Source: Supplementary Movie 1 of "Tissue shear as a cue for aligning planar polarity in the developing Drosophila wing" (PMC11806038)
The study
The authors image living Drosophila pupal wings, an epithelial sheet, and ask how mechanical stress in the tissue and cell movements relate to planar polarity, the shared orientation of cells within the sheet. They track cells and follow the polarity protein Frizzled (Fz) at cell junctions.

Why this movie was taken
It describes cell movement in unmanipulated wild-type wings, in the proximal-posterior region of the blade. Three panels, left to right, start at 24, 28 and 32 hours after pupal formation (hAPF); each covers 2 h, with 9 frames about 15 min apart and a printed clock (h:min). Whether the panels show the same wing is not stated. Grey signal is Fluorescent Fz (Fz::sfGFP according to the movie description), marking cell junctions. Coloured dots are tracked cells, coloured by their starting row along the image y-axis; lines are their trajectories. By the paper's convention, proximal is left and anterior is down. No scale bar is given.

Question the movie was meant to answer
How do cells in different rows move over 2 h, and how does this compare between the three developmental stages?

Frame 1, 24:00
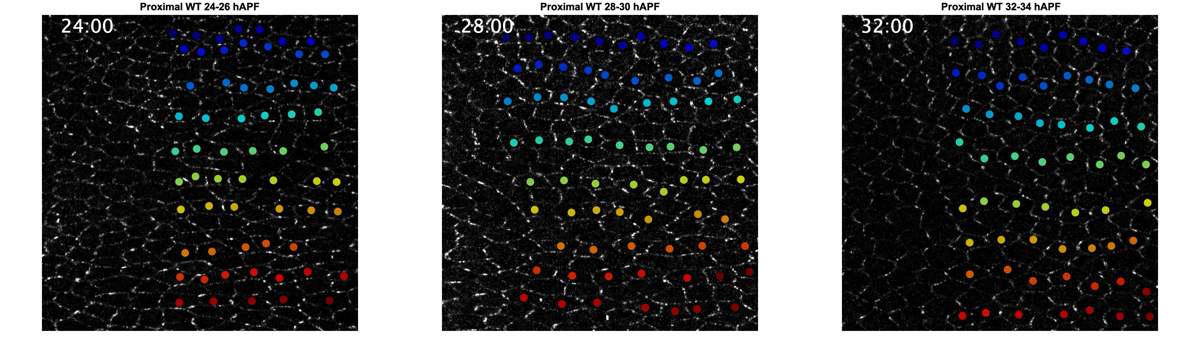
The pupal wing blade is an epithelial sheet whose cells are joined at apical junctions, and the Frizzled (Fz) signal outlines those cells here. In other work on this wing, the contracting hinge pulls on a blade anchored at its margin by extracellular matrix (PMC4574473). The resulting proximal-distal tension stretches cells and drives flow and neighbour exchange, before the cells relax to more isotropic shapes (PMC10843330). Fz belongs to the core planar polarity pathway: with Dishevelled it normally gathers at distal cell edges, opposite Vang and Prickle on the neighbouring cell, with Flamingo bridging the two. Because cells moving at different speeds would shear the tissue, rows of cells from anterior to posterior are tracked to ask whether they move together.

At 24 h, many cells are drawn out along the proximal-distal axis, as expected of tissue under tension or recently strained, although shape alone does not measure stress. At 28 h, and more clearly at 32 h, the cells are less elongated and more polygonal, consistent with shape relaxation. Fz lies in discontinuous puncta at all three stages, but its balance differs. At 24 h, junctions facing proximally or distally carry slightly less of it than lateral ones; at 28 h the two are about equal, and at 32 h the proximal-distal-facing junctions are roughly a fifth brighter. That fits polarity sharpening along this axis, though the signal cannot show which side of a junction holds Fz. No trajectories have formed yet, so the rows serve only as a baseline for movement.

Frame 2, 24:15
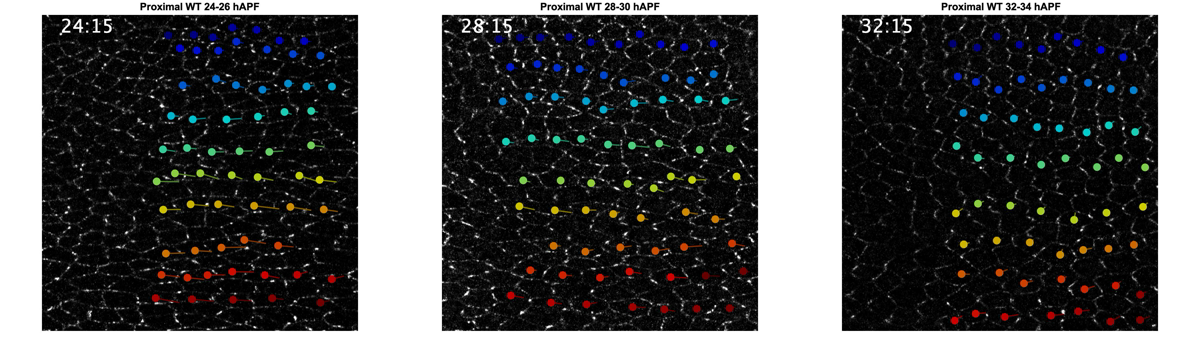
At 24 h the blade is flowing toward the hinge, and its rows are not moving together. Within 15 minutes the more anterior rows shift proximally about four times as far as the posterior-most ones, with the largest step in speed near the middle of the region. Whole-wing drift could add to the shared motion but would shift every row equally, so the difference shows neighbouring rows being sheared along the proximal-distal axis. The flow is probably driven by hinge contraction. Posterior cells may be held back by matrix, though other work finds Dumpy connections around the wing margin except in its posterior-proximal part (PMC4574473), so any such restraint may be indirect. Junctions must either deform or exchange neighbours to accommodate this shear, and one interval cannot show which.

At 28 h the proximal movement is shorter and only about twofold graded between rows. At 32 h most rows move less still, and posterior cells drift anteriorly as much as proximally, but the anterior-most row advances almost as far as its counterpart at 28 h. Flow is therefore subsiding unevenly, although a single interval is open to tracking error. Fz remains punctate at the junctions, with no clear redistribution.

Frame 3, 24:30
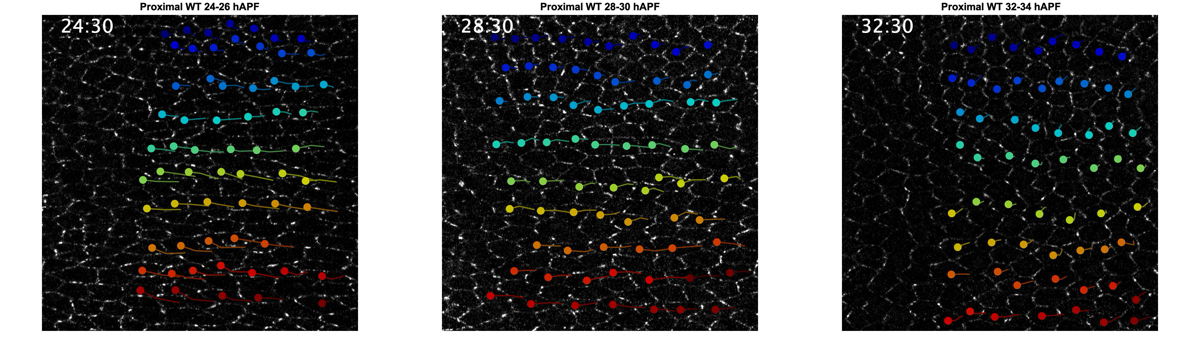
At 24 h the blade keeps flowing toward the hinge, but shear is now concentrated in its posterior part. The middle and anterior rows advance at nearly the same rate, while the posterior-most cells cover about a third of that distance. The anterior rows have slowed by roughly a quarter since the first interval. They also bend posteriorly, mainly at their proximal ends, whereas rows beside them run almost straight. Rigid rotation would deflect all rows alike, so local narrowing is possible, although one interval could be tracking noise.

At 28 h the gradient steepens because the anterior rows speed up, now moving at least as fast as those at 24 h, while posterior rows keep their earlier slow pace. Relaxed-looking cell shapes therefore need not mean that the tissue has stopped flowing or shearing. At 32 h movement is much smaller, with the anterior rows creeping about twice as far as the posterior ones and some middle cells hardly moving, probably because hinge pull and tissue resistance are nearing balance. Cells within each row largely keep their order, but that does not exclude neighbour exchange between rows.

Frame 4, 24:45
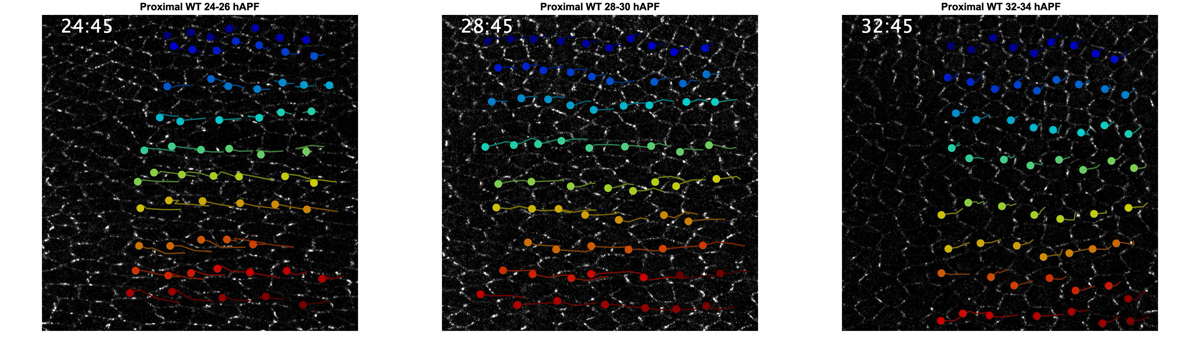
At 24 h the flow toward the hinge breaks down from the posterior side. The posterior rows reverse and slip slightly distally, the middle of the blade almost stops, and only anterior rows still creep toward the hinge, so shear between rows persists. Within middle rows the distal cells slip back while their hinge-ward neighbours still advance, pulling those rows longer along the proximal-distal axis. A drop in hinge pull with elastic recoil would fit, as would a distal shift of the whole wing, but a uniform shift cannot create differences within and between rows.

At 28 h every row slows by about a third, yet this tissue now flows fastest of the three, and anterior rows still advance about three times as far as posterior ones. At 32 h the middle rows join the anterior ones in a clear proximal shift, while posterior cells lag. That weakens my earlier suggestion that forces were nearing balance by this stage. Flow evidently does not decline smoothly with age. Uneven hinge pull or intermittent yielding of junctions could cause the fluctuations. Junctional Fz stays punctate, with no clear redistribution.

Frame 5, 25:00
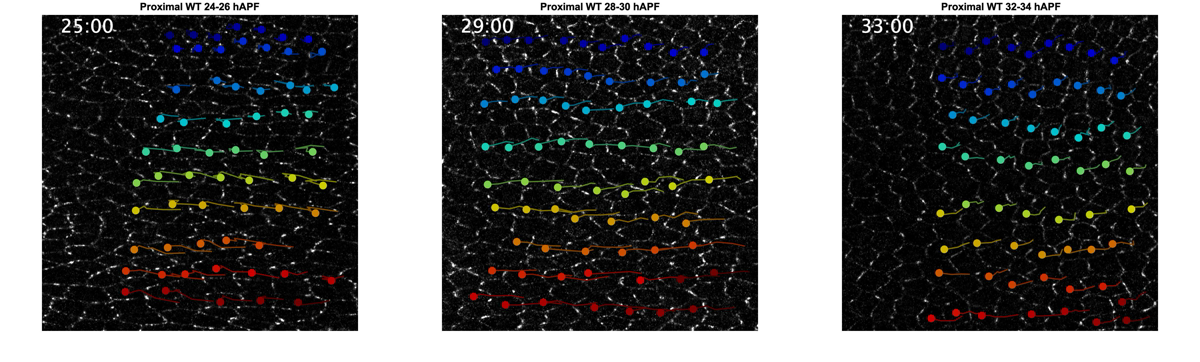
At 24 h the reversal spreads from the posterior rows into the middle of the blade, yet shear between rows persists. Posterior and most middle cells slip back distally, while the anterior-most rows stall or still creep proximally. A brief drop in hinge pull could let strained tissue recoil elastically, but a distal shift of the whole wing would look similar. Neither changes the main point: anterior cells still gain on posterior ones.

At 28 h flow weakens in all rows. The cells just posterior to the middle slow most, several hardly moving, whereas the anterior half still advances about three times as far as the posterior rows. The gradient is no steeper than before, but it now falls more abruptly, near the middle of the blade. At 32 h the middle rows that had surged slow sharply and posterior rows keep creeping, so rows move almost alike apart from a slightly faster anterior edge.

At 24 and 28 h speed thus fluctuates while the direction of shear stays the same. This probably reflects lasting differences in pull or resistance across the blade. Cells largely keep their order along rows, and Fz shows no clear redistribution.

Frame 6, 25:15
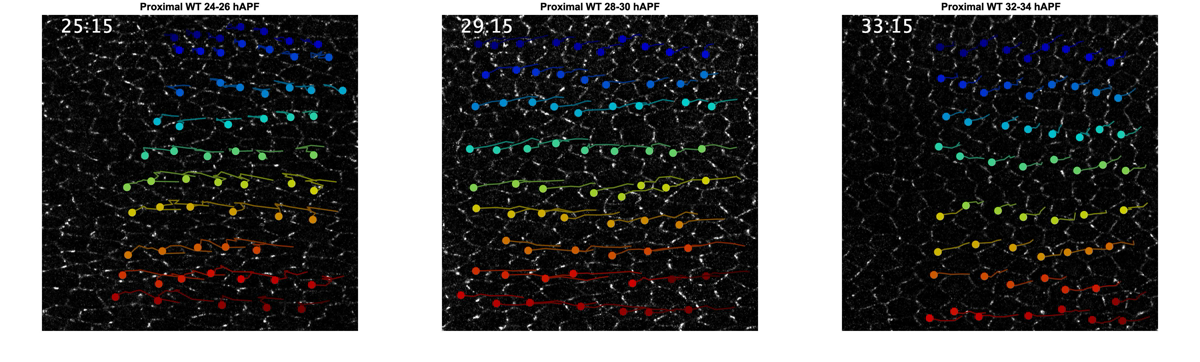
At 24 h the two sides of the blade now move in opposite directions. Posterior rows keep slipping distally, mid-posterior cells barely move, and most anterior cells resume flowing toward the hinge, although distal members of the anterior-most row lag. The whole region also shifts anteriorly, anterior rows more than posterior ones, so rows spread slightly apart. A uniform wing shift could change where motion reverses, but not the difference between rows, so the posterior-anterior shear is real. Posterior recoil or stronger restraint there remains a guess.

At 28 h, rows that had slowed resume proximal flow, and anterior rows still lead, by a smaller margin. In several middle rows the hinge-ward cells advance two or more times farther than distal ones, so those rows lengthen proximodistally. Cells could be stretching or intercalating, perhaps because pull is transmitted unevenly along the blade.

At 32 h most cells creep only slightly, with no clear gradient; the larger steps are scattered, including mid-posterior cells. Anterior leadership is therefore not constant at this stage. Junctional Fz shows no clear redistribution.

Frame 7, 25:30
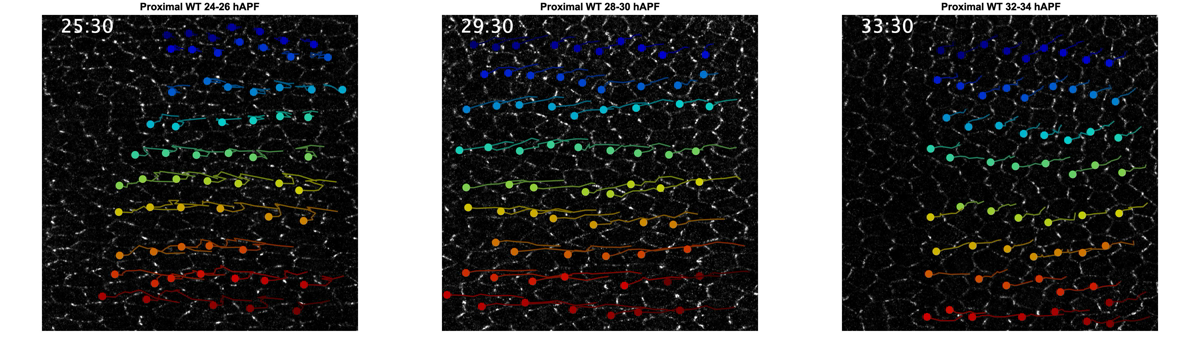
At 24 h the blade flows toward the hinge as one sheet again. The posterior rows that were slipping distally now advance, and anterior rows still move somewhat farther, so the shear is milder. Recovery after a temporary fall in hinge pull would fit, but so would whole-wing drift superimposed on a steady gradient. Drift cannot explain why distal cells in the two most posterior groups barely move while cells nearer the hinge advance, lengthening those groups proximodistally.

At 28 h proximal flow remains clearly graded, from small steps posteriorly to several-fold larger ones anteriorly. The earlier stretching along middle rows proves local and transient: one row still lengthens, but in its anterior neighbour distal cells now keep pace or catch up. Pull may therefore pass unevenly through the junctional network.

At 32 h middle and anterior rows resume modest proximal flow while most posterior cells scarcely move, restoring weak shear on the posterior side. Junctional Fz stays punctate, without clear redistribution.

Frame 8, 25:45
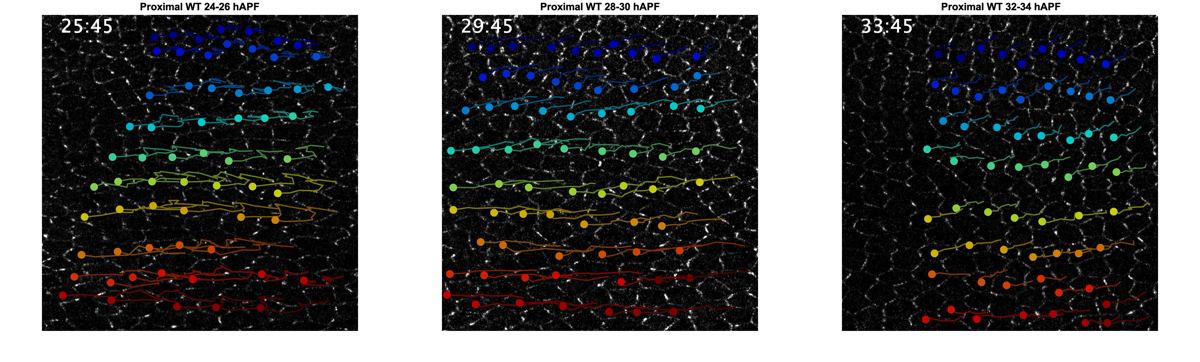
At 24 h the blade surges toward the hinge, and shear intensifies with it. All rows speed up, but unevenly: the posterior-most cells advance least, middle cells almost twice as far, and the anterior rows about three times as far. Most posterior cells that had slipped back now pass their earlier most proximal positions, as middle cells do too, so that reversal was only a pause. A rise in hinge pull or yielding of junctions could produce the surge; whole-wing drift could add to its speed but not its gradient.

At 28 h the average flow is unchanged, but its pattern shifts. The anterior-most cells slow by almost half, so the middle and mid-anterior rows now lead, while posterior rows remain slowest. Hinge-ward cells in several of the leading rows outrun distal ones, so those rows lengthen locally. Posterior rows also drift anteriorly while anterior rows do not, so the sheet narrows slightly across the anterior-posterior axis, as it would if cells were converging while the blade lengthens.

At 32 h posterior cells creep slightly and the anterior-most barely move, so the usual gradient is faintly reversed, a difference close to tracking noise. Fz shows no clear redistribution in this interval.

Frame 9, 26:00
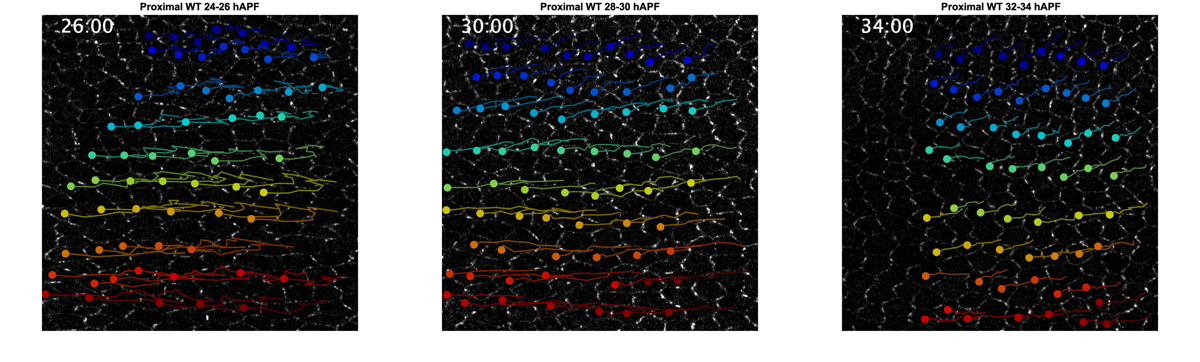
At 24 h the surge toward the hinge is already easing. Every row slows, the anterior ones by almost half, so the middle of the blade now moves abreast of the anterior side, by much of a cell length. The posterior-most rows advance only about a third as far, so shear is again concentrated posteriorly, as at 24:30. Stronger restraint of posterior cells would fit but is not tested here. In the rows bordering this lagging zone, hinge-ward cells outrun distal ones, so those rows lengthen proximodistally.

At 28 h proximal flow continues at the same pace without a clean gradient: the anterior-most cells take the largest steps, but posterior rows now keep up with the middle. At 32 h most cells barely move, apart from a few small anterior steps.

Over two hours net flow is proximal at all stages, with strong posterior-anterior shear at 24 and 28 h. At 32 h anterior cells travel less than half as far as at 24 h, while posterior cells travel about the same, so it is the fast flow that has faded. This suggests declining drive or a stiffer tissue. Fz becomes modestly brighter on proximal-distal-facing junctions relative to lateral ones across the 28 h window, and less certainly in the others, so polarity may be sharpening while the tissue shears. A link between the two is untested here.

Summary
The pupal wing blade is an epithelial sheet, held together by apical junctions, that flows toward the hinge, and its rows are not carried equally. In other work, hinge contraction against a margin anchored by extracellular matrix drives this flow (PMC4574473). From 24:00 to 24:30 anterior and middle cells move proximally well ahead of posterior ones. From 24:30 to 25:15 the flow stalls, and posterior, then middle, cells slip distally. It resumes at 25:30, surges to 25:45 and eases by 26:00. From 28:00 to 29:30 flow is steadier and graded; its average pace then holds, but the gradient weakens by 30:00. From 32:00 to 34:00 most cells only creep, though anterior rows still lead at times. Cells look more polygonal in the later panels, yet the 28 h tissue still shears, so relaxed shape does not mean mechanical rest. The cause is probably falling drive or rising resistance, but no force is measured. Fz stays punctate, but its balance shifts: junctions facing proximally or distally are slightly dimmer than lateral ones at 24:00, and about a quarter brighter by 32:00-34:00.

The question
Rows move proximally at all three stages, and anterior and middle rows travel farther than posterior ones. By 26:00 anterior cells near the hinge have moved about five times as far as the posterior-most. By 30:00 and by 34:00 the ratio is about two. The loss of shear comes mainly from the faster rows: anterior paths shrink from about four cell lengths at 24 h to three at 28 h and one and a half at 32 h, while posterior paths stay near one to one and a half. Shear therefore declines with age, though unevenly within each window. The companion movies support a mechanical origin: in the distal wing, in dumpy-RNAi wings and in severed wings, rows move nearly together along the proximal-distal axis. The movie answers clearly for these examples but only partly in general: replicates are absent, and comparing panels assumes equal magnification.

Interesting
First, flow at 24 h pauses and partly reverses between 24:30 and 25:15, starting posteriorly. This could be elastic recoil when hinge pull drops; in the companion severed wing at 28 h, cells do move distally. The reversal is clear, but its cause is uncertain because whole-wing drift could add to it. Imaging hinge and margin landmarks together, with laser cuts during pauses, would test this.

Second, rows lengthen proximodistally by about a fifth over two hours at 24 h with almost no anterior-posterior narrowing, so the tracked patch gains about a fifth in area. Stretching or neighbour exchange at constant area cannot explain that; cells may be enlarging apically, or the sheet flattening. At 28 h rows lengthen by about a tenth and the patch narrows by 4%; at 32 h it narrows equally without lengthening. I am moderately sure, since few cells are tracked. Segmentation could separate cell area, shape change and neighbour exchange.

Third, that narrowing at 28 and 32 h comes from posterior rows drifting anteriorly, by about half a cell length, while the anterior-most rows drift much less. Rigid rotation would tilt whole rows, and they hardly tilt, so convergence is more likely. The pattern is clear, its cause is not. Replicate wings registered to veins, with cuts in two orientations, would test it.

